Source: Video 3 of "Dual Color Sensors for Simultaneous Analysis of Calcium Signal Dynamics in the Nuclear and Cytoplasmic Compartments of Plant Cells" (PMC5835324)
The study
The authors build pairs of red and green GECO calcium sensors, one sent to the nucleus and one to the cytoplasm, and test them in root cells of Medicago truncatula and Arabidopsis exposed to microbial and abiotic stimuli.

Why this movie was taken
To image both compartments of one living cell together. It shows a single M. truncatula root hair in a transformed root expressing NRCG-GECO1, treated with 10⁻⁹ M Nod factor, a signal molecule from the symbiotic bacterium Sinorhizobium meliloti. Red is R-GECO1 in the nucleus; green is G-GECO1 in the cytoplasm; each gets brighter when calcium rises. Overlapping red and green look orange to yellow. Single panel: confocal fluorescence merged with bright field (grey). The printed clock (min:s:ms) runs from 0 to 1 min 59.75 s, about 0.25 s per frame over 480 frames. Scale bar 20 µm.

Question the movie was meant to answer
After Nod factor treatment, does calcium change in the nucleus and in the cytoplasm of the root hair, and how do the two signals compare in time and place?

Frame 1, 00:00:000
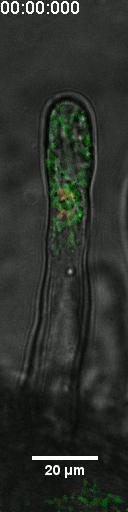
The system is one living *Medicago truncatula* root hair, a tubular outgrowth of a root epidermal cell and the type of cell that first meets rhizobia. From other work, LysM receptor kinases at its plasma membrane (NFP, LYK3) detect Nod factor. An unknown relay then reaches the nuclear envelope, where DMI1 and CNGC15 channels release stored calcium and the MCA8 pump returns it. The resulting repeated spikes, usually a minute or more apart, are decoded in the nucleus by the kinase CCaMK, which switches on nodulation genes. The open question is whether the cytoplasm shares each spike, and where it does so first.

At the start, the hair appears to be at low calcium in both compartments. R-GECO1 is weak and patchy, marking a nucleus about 30 µm behind the rounded tip. G-GECO1 is dim, in mottled cytoplasm around the nucleus and up to the tip, and fades toward the base, where a large vacuole probably fills the hair. The yellowish overlap at the nucleus probably comes from cytoplasm lying over and under it. The slightly wide tip could be a Nod factor-induced swelling or simply this hair's shape. Because brightness also depends on sensor amount and cytoplasm thickness, this frame is only a baseline, and a calcium change must be judged against it.

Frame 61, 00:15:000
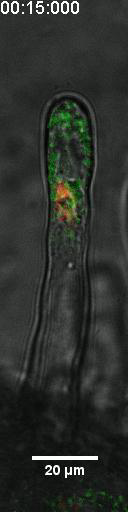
The nucleus now seems to be starting a calcium rise, while the cytoplasm as a whole has not followed. R-GECO1 only flickered around its starting level for about 12 s, then became clearly brighter by 15 s, most strongly in the tip-facing part of the nucleus. This fits the nuclear envelope beginning to release calcium into the nucleoplasm, but a slight shift of the nucleus through the optical section could also contribute, so the rise must persist to count as a spike. The darker centre of the R-GECO1 ring is probably the nucleolus.

G-GECO1 stays patchy at the tip and along the sides, with no wave through the hair. The yellow edge of the nucleus could be an early perinuclear rise or simply overlap. Cytoplasm keeps rearranging: a clearer region, probably vacuole, opens between nucleus and tip, leaving G-GECO1 mainly along its flanks. A granule behind the nucleus creeps about 2 µm tipward, so the hair is alive and streaming.

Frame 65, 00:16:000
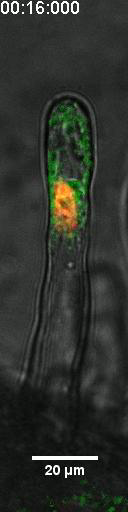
The nucleus is now in the fast rising phase of a calcium spike. R-GECO1 was already raised at the tip-facing end. Within about 1 s it brightens around the nucleolus and then toward the base, until nearly the whole nucleus is lit. The nucleus keeps its position against the vacuole edge and the granule behind it, so drift through the optical section is now a less likely cause. Such a steep rise fits channels opening along the nuclear envelope. The front-to-back order suggests release began at the tip-facing side, though uneven nuclear thickness could mimic it. The nucleolus fills in last and stays dimmer, probably because it holds less sensor.

G-GECO1 also rises over the nucleus, shifting the overlap toward orange-yellow, and modestly in the cytoplasm flanking it, while the tip shows no clear change. Calcium is therefore probably rising in perinuclear cytoplasm too, although a little G-GECO1 inside the nucleus could contribute. Whether this spreads tipward is still open.

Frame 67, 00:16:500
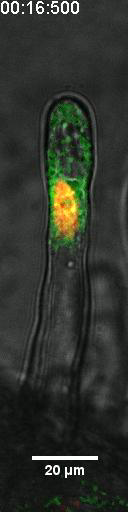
The calcium spike now involves the cytoplasm around the nucleus as well as the nucleus itself. Over half a second R-GECO1 brightens through to the base-facing end of the nucleus, completing a front-to-back fill that took about 1 s along some 14 µm. G-GECO1 strengthens along both flanks and forms a denser collar just behind the nucleus, where it was sparse. It passes half of its rise only a few tenths of a second after R-GECO1. Nuclear envelope channels probably feed the nucleoplasm first and calcium then reaches the adjoining cytoplasm, or is released there too. G-GECO1's lower calcium affinity (750 against 480 nM, PMC3465963) could also make the cytoplasm seem to lag.

The nucleolus stays darker in G-GECO1 as well as in R-GECO1. Some of the G-GECO1 over the nucleus therefore probably lies in the nucleoplasm, with cytoplasm above and below adding to it, so the flanks and collar are the safer evidence for cytoplasmic calcium.

Toward the tip, G-GECO1 looks fuller and more even, but this is small and cytoplasm is rearranging there, so a tipward spread is only suggested.

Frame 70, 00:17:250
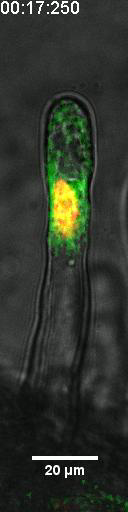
The calcium spike is now building in the cytoplasm around the nucleus, while the nuclear rise appears to level off. R-GECO1 stays high but gains little, although about a third of the nucleus is at display saturation. G-GECO1 keeps climbing over the nucleus, first around the nucleolus and then toward the base, a weaker version of the earlier front-to-back order of R-GECO1. It also strengthens in the cytoplasm along the flanks, most at the tip-facing shoulders, and the collar behind the nucleus reaches about 2 µm farther toward the base, probably because calcium lights up cytoplasm that was too dim to see.

This pattern fits calcium released at the nuclear envelope and spreading outward. Cytoplasmic buffers and pumps probably slow and weaken the signal as it spreads.

Tipward of the nucleus, G-GECO1 is still patchy but its total is now rising. Cytoplasm in the first few micrometres ahead of the nucleus is about twice as bright as at rest, and farther on the gain is small. The gain lies along the walls of the hair and falls off with distance, which fits calcium spilling from the nuclear region toward the tip rather than a signal that began at the tip.

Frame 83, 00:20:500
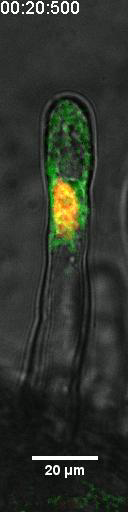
The calcium spike has passed its peak and is starting to decline, first in G-GECO1. Both sensors were strongest at about 17.75-18.25 s, roughly 2 s after the steep nuclear rise. G-GECO1 then fell gradually over the nucleus, flanks and rear collar, especially over the tip-facing part of the nucleus, while R-GECO1 remains high with only slight dimming, clearest at the base-facing end. The nucleus stays in place, so drift is an unlikely cause.

The fast rise and slower fall fit channels that open together, followed by gradual recovery: pumps, probably including MCA8, return calcium to the nuclear envelope and ER while buffers hold some of it. Cytoplasmic calcium may clear sooner because it has more pumps and room to spread, but G-GECO1's lower affinity would also make it fade first, and saturation could hide an early fall in R-GECO1.

Meanwhile a weaker rise has travelled toward the tip. G-GECO1 along the walls ahead of the nucleus nearly doubles, cresting at about 18 s near the nucleus and at 19.5-20 s within about 15 µm of the tip. Crests that come later and weaker with distance fit passive spread from the nuclear region, as reported in other root hairs (PMC6539980). Moving cytoplasm adds to the change at the extreme tip.

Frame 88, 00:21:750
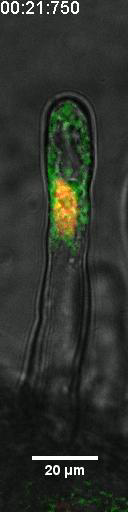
Calcium is now falling in the nucleus as well as in the cytoplasm around it, so the whole spike has entered recovery. R-GECO1 loses brightness most clearly in the base-facing third of the nucleus, and the nucleolus stands out again as a darker area because the nucleoplasm around it no longer outshines it. G-GECO1 also weakens over the nucleus, along the flank with the wider cytoplasm and in the rear collar. The loss is patchy and much slower than the roughly one-second rise, as expected if channels have largely closed and pumps are refilling the nuclear envelope and ER while calcium slowly leaves buffers and sensors.

The base-facing end lit last and is fading first. Release there may have been weaker or shorter, but a thinner nucleus with less sensor in the optical section would look similar.

Toward the tip, G-GECO1 loses more than half of its delayed rise, so the weak signal that had spread there is fading too, while its patches keep shifting around the clear, probably vacuolar, region.

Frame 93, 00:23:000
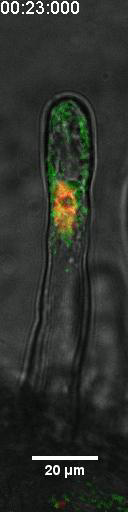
Calcium is still draining from both compartments, with no sign of a second release. R-GECO1 dims unevenly over the whole nucleus, leaving the brightest nucleoplasm as a ring around the nucleolus. G-GECO1 falls too: it weakens beside the nucleolus, the flanks become thinner and patchier, and the rear collar shrinks toward the nucleus. The nucleolus looks darker by the end, as expected if calcium is falling in the cytoplasm above and below it, but its tint flickers between frames. Pumps and buffers are probably still clearing what the channels released.

At the base-facing end, as elsewhere, G-GECO1 reached half of its fall about 1 s before R-GECO1. Cytoplasm may really clear first, or the sensors' affinities may make it appear so.

Toward the tip, G-GECO1 sinks almost to its resting level. Deep in the root, a small R-GECO1 spot brightens, possibly another cell's nucleus starting its own rise, but it must persist to count.

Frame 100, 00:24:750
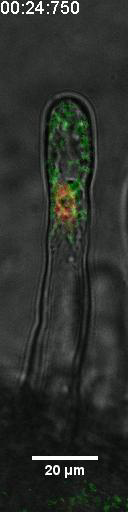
The nucleus has lost most of its calcium rise by now, about 9 s after the steep upstroke, and the perinuclear cytoplasm is nearly back to rest. R-GECO1 dims from an almost continuous bright field to separate patches around the nucleolus, and the base-facing third is nearly dark. Display saturation can no longer hide the fall. The granule behind the nucleus and the vacuole edge barely move, so drift remains an unlikely cause. Pumps are probably outpacing any remaining release, while calcium leaving buffers stretches out the decline.

G-GECO1 also weakens over the nucleus and its rear collar thins to a few strands. Cytoplasm at the tip-facing shoulder and toward the tip stays lit, but only at about the brightness it had before the spike, so what remains there is probably resting fluorescence in thicker cytoplasm.

The R-GECO1 spot deep in the root flickered and disappeared, so it does not count as a spike.

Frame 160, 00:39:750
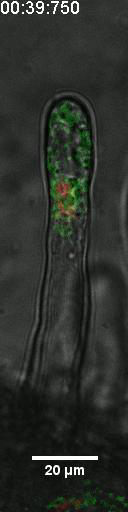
The hair finishes its spike and returns to rest, while a second cell deeper in the root fires one of its own. In the hair, R-GECO1 is back near its resting level by about 27 s, some 11 s after the upstroke, and then stays flat as uneven patches around the nucleolus. G-GECO1 reached rest about a second sooner and afterwards only shifts around and behind the nucleus, so I see no second release. Pumps have probably cleared the released calcium well within the first third of this interval.

In the deeper cell, R-GECO1 begins to rise at about 29 s, and G-GECO1 follows within a few tenths of a second, over the nucleus and in the cytoplasm around it. Both peak near 31 s, then fall together, and are close to rest by about 40-41 s. The fast rise, slower fall and duration resemble the hair's spike. The site matches the earlier flickering R-GECO1 spot, so that spot probably did mark a nucleus, though its flicker was not this spike.

The two upstrokes are almost 14 s apart, so the cells did not spike in synchrony. Adjacent cells generally do not in other work (PMC6539980). Each probably runs its own oscillator, but one pair cannot exclude coupling.

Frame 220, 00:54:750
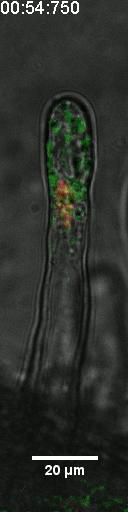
The hair is resting between spikes, about 38 s after its upstroke, with no second coordinated calcium release. R-GECO1 stays in uneven patches around the nucleolus. These look more orange by 54.75 s, but similar shifts come and go earlier in the interval, so this is not yet a new rise. Such a pause is expected if pumps are refilling the nuclear envelope and ER and the channels must recover before they can fire again.

G-GECO1 only redistributes: its strands behind the nucleus thin out, patches move along the flanks and tip, and a small rounded body, perhaps a vacuole lobe or organelle, becomes clear beside the nucleus. The R-GECO1 area ends up narrower and more drawn out toward the base, so the nucleus may be changing shape or turning, which could itself alter the overlap.

In the deeper cell, R-GECO1 fades almost completely while faint G-GECO1 remains, consistent with its spike ending and cytoplasm returning to resting fluorescence.

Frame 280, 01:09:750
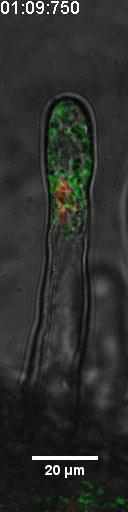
The hair is still between spikes: about 53 s after its upstroke, neither compartment shows a new sustained calcium rise. R-GECO1 shifts among patches in the nucleus, and by 1:09.75 they outline the nucleolus again, but brightness fluctuates without building. The narrow, drawn-out R-GECO1 area I noted at 54.75 s does not persist, so the nucleus probably did not change shape. The pause remains compatible with the 50-100 s spacing known from other work (PMC6539980), with stores refilling and channels recovering.

G-GECO1 remains fairly strong in cytoplasm beside the nucleus, especially at its tip-facing shoulders, with no front moving tipward. Its patches rearrange along the flanks and tip around a persistent clear pocket, probably vacuole, while the small rounded body beside the nucleus is no longer distinct. Streaming explains these changes better than calcium release.

In the deeper tissue, G-GECO1 brightens modestly for about 4 s, from 1:05.5, with barely any R-GECO1. The gain is only about a tenth of that cell's earlier spike. It could be a small cytoplasmic calcium transient or cytoplasm drifting into the optical section, but it is not a second full spike.

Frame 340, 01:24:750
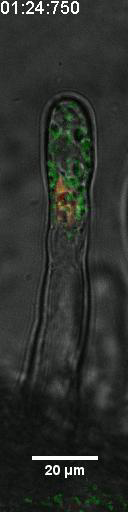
The hair is still between spikes: almost 70 s after its upstroke, neither compartment shows a new, lasting calcium rise. R-GECO1 shifts among patches around the nucleolus and lower in the nucleus, but no brightening builds from one moment to the next as it did during the spike. Stores may still be refilling or channels recovering, and a pause this long is not unusual for Nod factor spiking in other work.

The tip-facing end of the nucleus looks more pointed by 1:24.75. The taper varies over the interval, so it could reflect cytoskeletal pulling or simply uneven weak signal. The nucleus otherwise keeps its place in the hair.

G-GECO1 keeps rearranging around the vacuole-like region and along the flanks, without a front travelling toward the tip. The small clear pocket between nucleus and tip persists while cytoplasm shifts around it, which favours streaming over calcium release.

The deeper cell also stays quiet, more than 50 s after its own spike; the faint G-GECO1 there only fluctuates.

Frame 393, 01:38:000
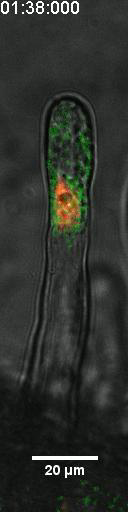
The hair has fired a second calcium spike, so its nuclear signal is now a repeating oscillation. R-GECO1 only flickered in patches until about 1:37.25, then climbed to half of its rise by 1:38, filling almost the whole nucleus and leaving the nucleolus as a darker body. This upstroke comes about 82 s after the first, which suggests that the stores have refilled and the nuclear envelope channels have recovered enough to open together again. This time the tip-facing end does not lead: the first gains, at about 1:37.5-1:37.75, are around the nucleolus and toward the base, and the front joins within about half a second. Release therefore need not always begin at the same part of the envelope.

G-GECO1 also strengthens along the nuclear flanks and slightly in a collar behind the nucleus, while cytoplasm toward the tip does not brighten. G-GECO1 is still weak relative to R-GECO1, as it was early in the first spike, so the cytoplasmic signal may still be climbing.

The pointed tip-facing end persists in this strong signal, and the first spike outlined a similar taper, so it is probably real nuclear shape. The deeper cell shows only faint R-GECO1 flicker, not a matching spike.

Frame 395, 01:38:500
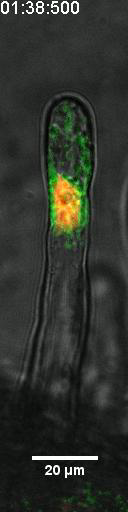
The second spike is in its steep phase, and calcium is climbing in the nucleus and, only a few tenths of a second behind it, in the surrounding cytoplasm. R-GECO1 passes half of its rise at every level of the nucleus within about 0.2 s, so the front-to-back order of the first spike is not repeated. G-GECO1 even passes half of its rise slightly earlier over the base-facing part, at about 1:38.2, than over the front at about 1:38.5. It gains on R-GECO1 over the nucleus and brightens along both flanks into a nearly continuous rim.

A rim hugging the nucleus fits release at the nuclear envelope reaching both sides, with buffers and pumps probably confining it. Cytoplasm well ahead of the nucleus has hardly changed yet, and the strands behind the nucleus extend no farther. The nucleolus loses contrast, probably because brighter nucleoplasm and cytoplasm above and below it add signal.

The deeper cell does not join in, so the two cells still appear to spike out of step.

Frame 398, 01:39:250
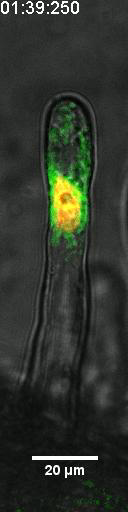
The second spike now repeats the sequence of the first: nuclear calcium is near its plateau while the signal from the surrounding cytoplasm keeps climbing. R-GECO1 gains little over 0.75 s, but G-GECO1 strengthens over the tip-facing part of the nucleus and around the nucleolus, and less over the base-facing third. G-GECO1 lags again, through either calcium spreading from the envelope or its lower affinity.

Both flanks brighten, most at the tip-facing shoulder, and faint strands behind the nucleus reach a few micrometres farther toward the base. The rise also begins to spill tipward: G-GECO1 gains in the cytoplasm along the walls up to about 10 µm ahead of the nucleus, while the tip itself hardly changes.

The nucleolus now stands out darker in both sensors. If the overlap came only from cytoplasm above and below, G-GECO1 should cover it too, so some G-GECO1 probably lies in the nucleoplasm. The flanks and rear strands are thus the safer evidence for cytoplasmic calcium.

The deeper cell remains quiet.

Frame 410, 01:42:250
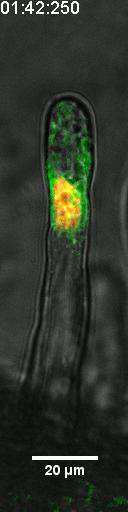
The second spike has passed its peak and is starting to recover, with G-GECO1 falling first while nuclear calcium stays near its plateau. Both sensors are strongest at about 1:39.75-1:40.25, some 2 s after the steep nuclear rise, much as in the first spike. G-GECO1 then fades unevenly over the nucleus and along its flanks, while R-GECO1 loses little. The repeated sequence suggests the same clearance machinery acting each cycle: channels closing while pumps draw calcium back into the envelope and ER. G-GECO1's lower affinity and R-GECO1 saturation could still exaggerate the difference.

Behind the nucleus the collar thins to fewer strands. Ahead of it, cytoplasm along the walls brightens about two- to threefold near the nucleus and crests at about 1:40.25, with a weaker, slightly later crest some 14 µm from the tip and little change at the tip itself. The signal therefore again spreads tipward from the nuclear region and dies away with distance.

The nucleolus blurs in some frames near the peak and darkens again later, but on average it stays dimmer than its surroundings in G-GECO1, which still favours some G-GECO1 in the nucleoplasm. The deeper cell remains quiet.

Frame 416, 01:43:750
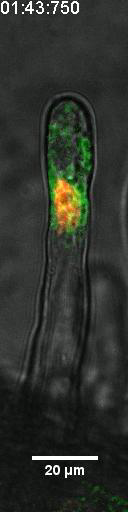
Calcium is now falling in the nucleus as well as in the surrounding cytoplasm, so the second spike has entered full recovery about 5-6 s after its upstroke, close to the first spike's timing. R-GECO1 dims unevenly, most in the base-facing third and along the side bordering the wider cytoplasm. G-GECO1 weakens over the nucleus, and the rear collar shrinks to a few faint strands. The decline is gradual, again as expected if channels have mostly closed and pumps are working against calcium leaving buffers and sensors.

Along that wider-cytoplasm side, the overlap now leans toward G-GECO1. The nucleus is probably thin there with cytoplasm lying over it, so a falling R-GECO1 signal exposes the cytoplasmic one; faster nuclear clearance could look similar.

The nucleolus keeps some G-GECO1 signal, probably from cytoplasm above or below it, although it stays dimmer than the nucleoplasm around it. Tipward, the weak rise ahead of the nucleus is fading as well, while patches keep rearranging around the vacuole-like region, and the deeper cell stays quiet.

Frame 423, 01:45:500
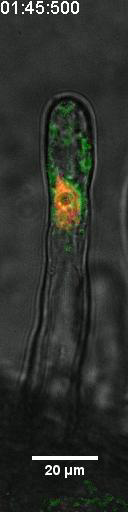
Calcium is still draining from the nucleus and its surrounding cytoplasm, about 7 s after the steep upstroke, with no sign of renewed release. G-GECO1 weakens over the nucleus, and the rim facing the wider cytoplasm thins. R-GECO1 dims throughout the nucleus and passes half of its fall first in the base-facing third, leaving the strongest nucleoplasmic signal in the tapered front and a ring around the nucleolus. The first spike looked similar at this stage, so the same pumps and buffers are probably setting the pace of recovery in each cycle.

The nucleolus flickers in tint, then ends dark in both sensors. Falling calcium in the overlying cytoplasm would do this, although a slight focus change could also sharpen it.

The side of the nucleus that leaned toward G-GECO1 at 1:43.75 no longer does, so that lean did not show faster R-GECO1 loss there.

Behind the nucleus, G-GECO1 is reduced to small isolated patches. Tipward cytoplasm is back near its resting brightness, and the deeper cell shows faint flicker without a spike.

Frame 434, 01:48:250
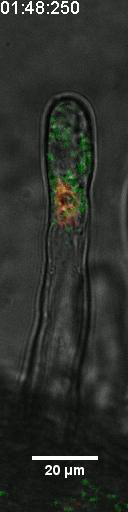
Calcium has now drained enough from the nucleus to break up its signal, about 10 s after the second upstroke, and the perinuclear cytoplasm is falling too. R-GECO1 shrinks from a nearly continuous field to duller patches around the nucleolus and in the tip-facing part, with the base-facing third dimmest. The first spike reached this patchy state at a similar stage, so clearance probably works at much the same pace each cycle.

Over the nucleus G-GECO1 loses ground to R-GECO1 by 1:47-1:47.75, again suggesting that G-GECO1 fades ahead of R-GECO1. The rear collar is nearly gone, yet the flank facing the wider cytoplasm and the tip-facing shoulders stay lit, probably with resting fluorescence. The nuclear front looks blunter at 1:47.25, then pointed again, so its outline partly depends on signal strength.

The deeper cell shows weak, intermittent R-GECO1 without a coordinated rise. If it shared the hair's interval of about 82 s, its next spike would be due at about 1:51-1:52.

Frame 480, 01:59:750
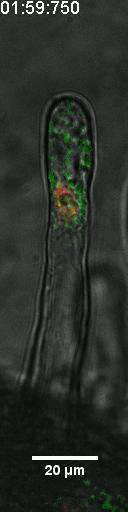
The hair is back at rest after its second spike, with no renewed calcium release in either compartment. R-GECO1 is close to its resting level by about 1:50, some 12 s after the upstroke, and then only fluctuates as an uneven ring around the nucleolus, with the base-facing third nearly dark, much as after the first spike. Pumps have probably returned most of the released calcium to the nuclear envelope and ER. G-GECO1 stays on the flank facing the wider cytoplasm and shifts in patches around the tipward vacuole-like region, which fits streaming at resting calcium.

The deeper cell shows only weak R-GECO1 flicker and passes the 82 s mark without a bright spike, so its interval is probably longer or irregular, which supports separate oscillators.

Across the movie, both spikes involve nucleus and perinuclear cytoplasm. G-GECO1 rises a few tenths of a second after R-GECO1, both peak together about 2 s after the steep rise, and G-GECO1 fades first. A weaker, later rise spreads from the nucleus toward the tip. This favours release at the nuclear envelope, although sensor affinity could account for the lag.

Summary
Root hairs sense Nod factor at the plasma membrane and, from other work, relay it to nuclear envelope channels that release stored calcium in repeated spikes. This hair began at low calcium. R-GECO1 rose in the nucleus from about 15 s, climbing from the tip-facing end to the base within about 1 s. G-GECO1 followed around the nucleus a few tenths of a second later, and both peaked at 17.75-18.25 s. A weaker rise then spread toward the tip, cresting there at about 20 s. Both sensors were back near rest by about 27 s. After about 82 s, with no coordinated release in between, the hair fired again: R-GECO1 was half-way up by 1:38, both sensors peaked at 1:39.75-1:40.25, the cytoplasmic signal again spread part of the way tipward, and the hair was near rest by about 1:50. A deeper cell spiked once, peaking at about 31 s, out of step with the hair. Pumps, channels and stores are inferred; the movie shows only sensor signals.

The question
Partly answered. Calcium rises in both compartments in each of two spikes. The cytoplasmic rise is strongest around the nucleus and spreads tipward weaker and later with distance, clearly in the first spike and only part of the way in the second; none starts at the tip. Other work also reports spikes that are delayed and weakened away from the nucleus (PMC6539980). G-GECO1 in the flanks and rear collar is the best cytoplasmic evidence, because the nucleolus is dark in G-GECO1 too, so part of the overlap over the nucleus probably comes from sensor in the nucleoplasm.

The nucleus appears to lead: half-rise comes about 0.2-0.9 s earlier in R-GECO1 than in the flanks and collar, the peaks coincide, and G-GECO1 falls about 1-2 s sooner. G-GECO1's lower affinity (750 against 480 nM, PMC3465963) and display saturation of R-GECO1 could produce much of this. In the companion movie with the sensors swapped, sampled every 1.25 s and averaged over about ten spikes, perinuclear cytoplasm shows no clear lag. True order and relative size therefore remain unsettled. With no untreated hair or pre-treatment period shown, this movie alone cannot prove that Nod factor caused the spikes.

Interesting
In the first spike, nuclear calcium filled from the tip-facing end; in the second, all parts rose within about 0.2 s, and the earliest gains were around the nucleolus and toward the base. The release site may vary between cycles. Confidence is high that the two differ, moderate to low on why; faster imaging with a ratiometric nuclear sensor and tagged CNGC15 or DMI1 would test it.

The deeper cell spiked almost 14 s after the hair and did not repeat fully before the end. Each cell may run its own oscillator, and in a companion movie neighbouring hairs also spike out of step, every 65-110 s or so. I am confident that they were out of step, but not that they are uncoupled; longer recordings of many neighbours, with plasmodesmata closed, would test coupling.

The tipward rise grew later and weaker with distance, crossing roughly 15 µm in 1-2 s. This fits passive diffusion better than a regenerating wave, which should keep its size. Confidence is moderate, because cytoplasm was also moving near the tip; a ratiometric cytoplasmic sensor, with and without streaming inhibitors, would test it.

